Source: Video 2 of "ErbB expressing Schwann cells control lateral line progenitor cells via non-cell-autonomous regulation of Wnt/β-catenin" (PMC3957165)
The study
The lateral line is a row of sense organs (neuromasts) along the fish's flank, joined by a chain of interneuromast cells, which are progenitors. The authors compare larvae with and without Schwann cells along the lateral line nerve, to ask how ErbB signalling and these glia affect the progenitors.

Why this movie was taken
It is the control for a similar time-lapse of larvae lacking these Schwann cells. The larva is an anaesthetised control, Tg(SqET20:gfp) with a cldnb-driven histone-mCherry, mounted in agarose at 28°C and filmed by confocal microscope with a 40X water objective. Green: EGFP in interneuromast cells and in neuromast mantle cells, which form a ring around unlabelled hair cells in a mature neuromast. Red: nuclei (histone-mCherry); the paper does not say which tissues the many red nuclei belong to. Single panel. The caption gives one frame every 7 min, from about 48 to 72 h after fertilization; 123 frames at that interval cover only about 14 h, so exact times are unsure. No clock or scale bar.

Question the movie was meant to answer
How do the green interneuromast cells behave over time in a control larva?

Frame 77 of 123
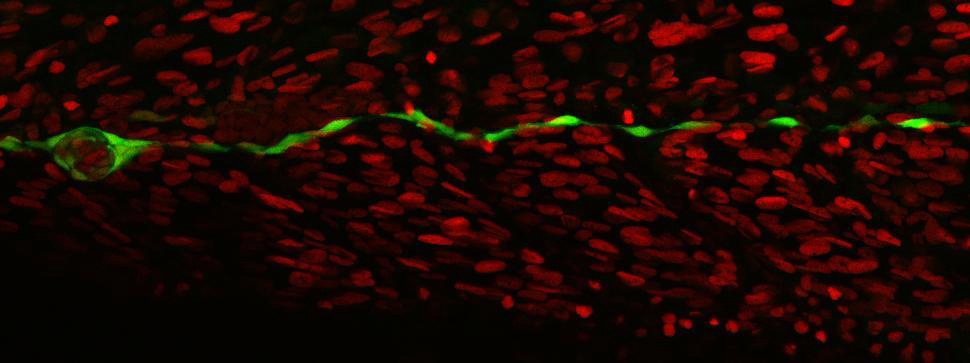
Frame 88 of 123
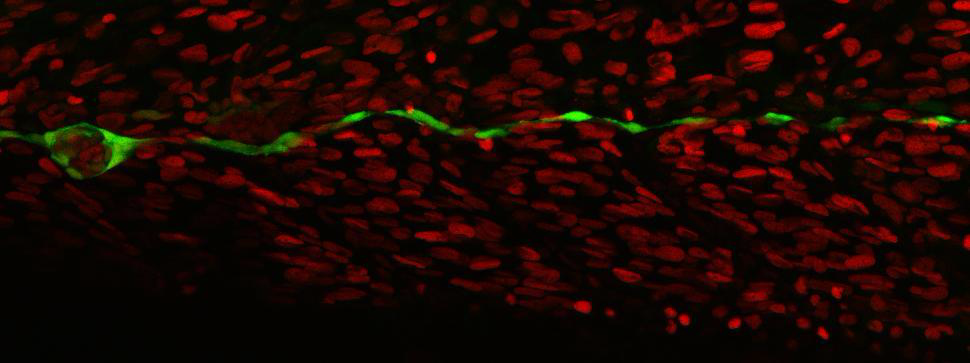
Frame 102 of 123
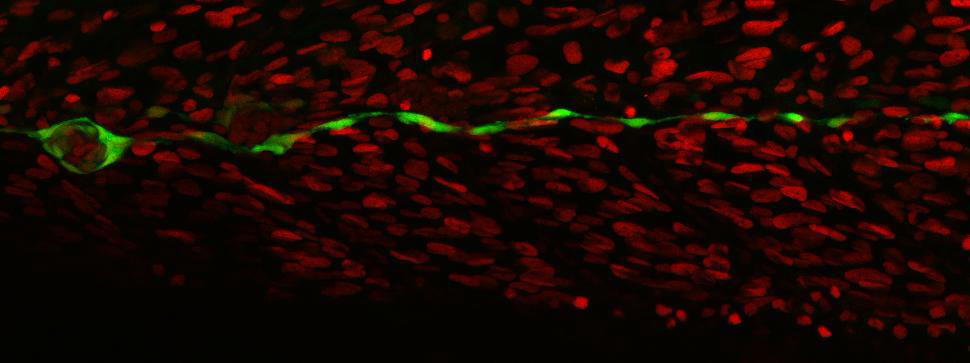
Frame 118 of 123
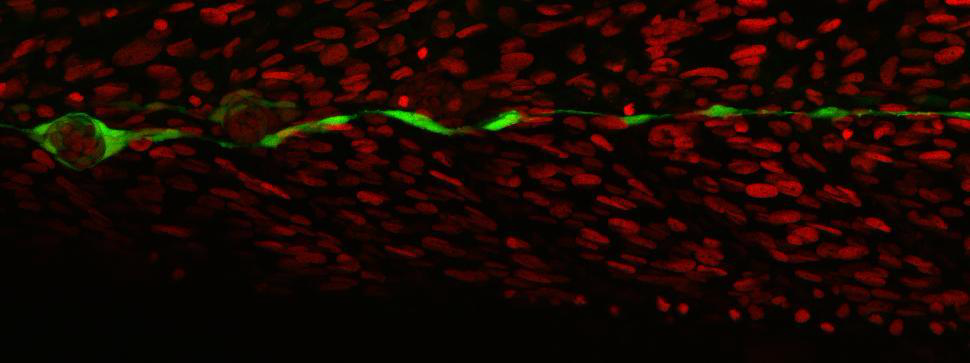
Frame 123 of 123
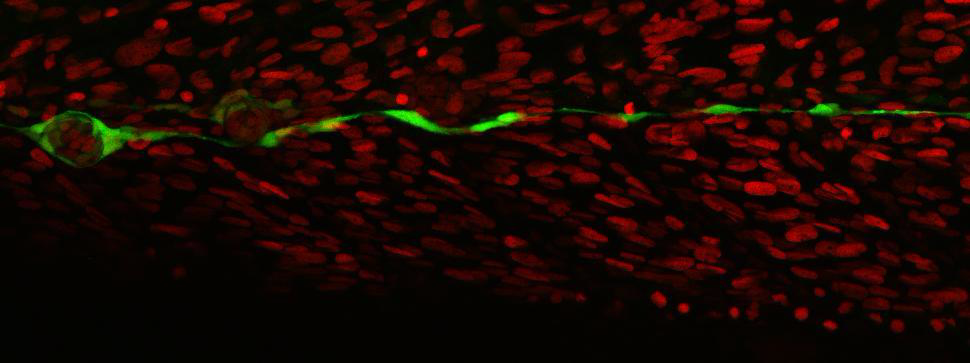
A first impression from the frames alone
The progenitor chain is pushed into a ventral bow beneath the new organ, a possible first step of release from glial restraint. The chain is nearly straight here while the second primordium passes (about frames 60-70). It sags ventrally once the rear of the primordium stalls and rounds up, and stays bowed to the end. The known part is that secondary neuromasts can displace primary interneuromast cells away from the nerve and its Schwann cells. The inference is that this film catches the mechanical step hours before any proliferative response, so displacement and activation could be timed separately. The nerve and glia are unlabelled, so the distance from them is not shown.

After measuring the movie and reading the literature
New sense organ pushes progenitor chain downward
In one control fish larva, the older thread of progenitor cells bends around the lower side of a newly laid sense organ, a displacement already described in print and visible in this paper's own figures.

Neither film can test cause or consequence: nerve and glia are unlabelled, the second primordium was not removed, and no displaced cell was followed to division. What follows is one deposition event in one control larva.

In that event, the thread of interneuromast cells becomes bent around the underside of a newly laid sense organ. The second primordium, a band of dim crowded nuclei, glides along the dorsal side of the chain. The segment is nearly straight at frames 37-55. From about frame 60, when the primordium's rear stops, it sags, reaching about 24 px near frame 109. The first reader's frame 77 is late, and the bow partly relaxes after about frame 110.

The whole flank drifts dorsally, so I measured the chain against skin nuclei at 16 positions. Under the new organ, 3 of 16 shift 16-25 px ventrally. Four neighbours that the primordium passed shift 6-16 px, and the other 9 shift 6 px or less. The displacement is real and local. Not all bends have this origin: the segment sagged somewhat before the primordium came, and a second trough was present from the start and did not clearly deepen when the primordium reached it.

Video 1, a larva lacking Schwann cells along the nerve, repeats this only partly. Two of 9 positions shift 7-12 px, as the primordium arrives rather than when it stalls, and the bow does not deepen afterwards. That fits crowding, but not a rule that stalling starts the bow. It also means a bow cannot by itself show that cells have left the glia.

The paper uses Video 2 only to show no proliferation and little migration. Its figures show the end result, a chain bowed below primII neuromasts (Fig 5E; Fig 5-supplement 1), and its model has ventral movement away from Schwann cells. Fig 1D shows the Schwann cell line straight while neuromasts lie ventral to it. The nearest paper opened, PMC4823859, states that secondary neuromasts displace primary interneuromast cells ventrally, away from Schwann cells, and so activate them; PMC9285731 says the same.

The remaining claim, that this bow is the first step of release, is inference. In the paper's own 4 and 6 dpf images the lef1-positive clusters (2 of 2) sit between secondary neuromasts, not at the bottom of a bow, though the whole chain may have moved. I judge crowding by the organ likely for this event, the link to activation untested, and the finding already known. Only a time course of one bow is left, and the older papers that may contain it were not opened.

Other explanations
1. Drift, rotation or skin growth alone: real motion, but it cannot give a 16-25 px shift at 3 positions and 6 px or less at 9 others. About 8%.
2. Active ventral migration of interneuromast cells, as the source paper words it, with the organ coincidental: the match in place and time argues against it; not excluded. About 12%; may contribute.
3. Pre-existing slack or waviness: true of the second trough and of the early sag. It may set how easily the chain bends but does not explain renewed onset at frame 60.
4. Nerve and glia bow together with the chain: untested, unlabelled. Fig 1D (straight mbp line) and the statement in PMC4823859 argue against it in general.
5. Tracing error: overlays follow the chain; an early trace that jumped to the new neuromast at frame 121 was replaced.

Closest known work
Nearest: PMC4823859 (Sanchez 2016, opened). Its Background says primary interneuromast cells are displaced ventrally by deposition of secondary neuromasts, which separates them from Schwann cells and stimulates new neuromasts. Same event, same consequence.
PMC9285731 (2022, opened): first-line interneuromast cells are pushed ventrally by the migrating second primordium, away from the Schwann cell signal, which activates them; it credits Ledent 2002, Ghysen and Dambly-Chaudiere 2007 and Nunez 2009.
PMC3957165 (source, opened): figures show the bowed chain; the model has ventral movement away from glia.
Left as new: only a frame-by-frame time course of one bow (frames 60-103) against tracked skin. The primary papers (Ledent 2002, Lopez-Schier and Hudspeth 2005, Nunez 2009) were not opened and may contain it.

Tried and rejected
Raw y position as evidence of descent: rejected, the chain hardly descends in the image. Region-wide phase correlation for drift: inconsistent between regions, replaced by template tracking. An early sag at x about 160 (frames 28-60) looked like a bow travelling with the primordium, but the trace runs over the top of the older neuromast there. The second trough as another case of pushing: failed, it predates the primordium. Chord sag in Video 1 as a repeat: weak, since 9-14 px was present at frames 200-206; the skin-relative test gave only a partial repeat. Interneuromast divisions were not counted; the paper's statement of none is taken as given.

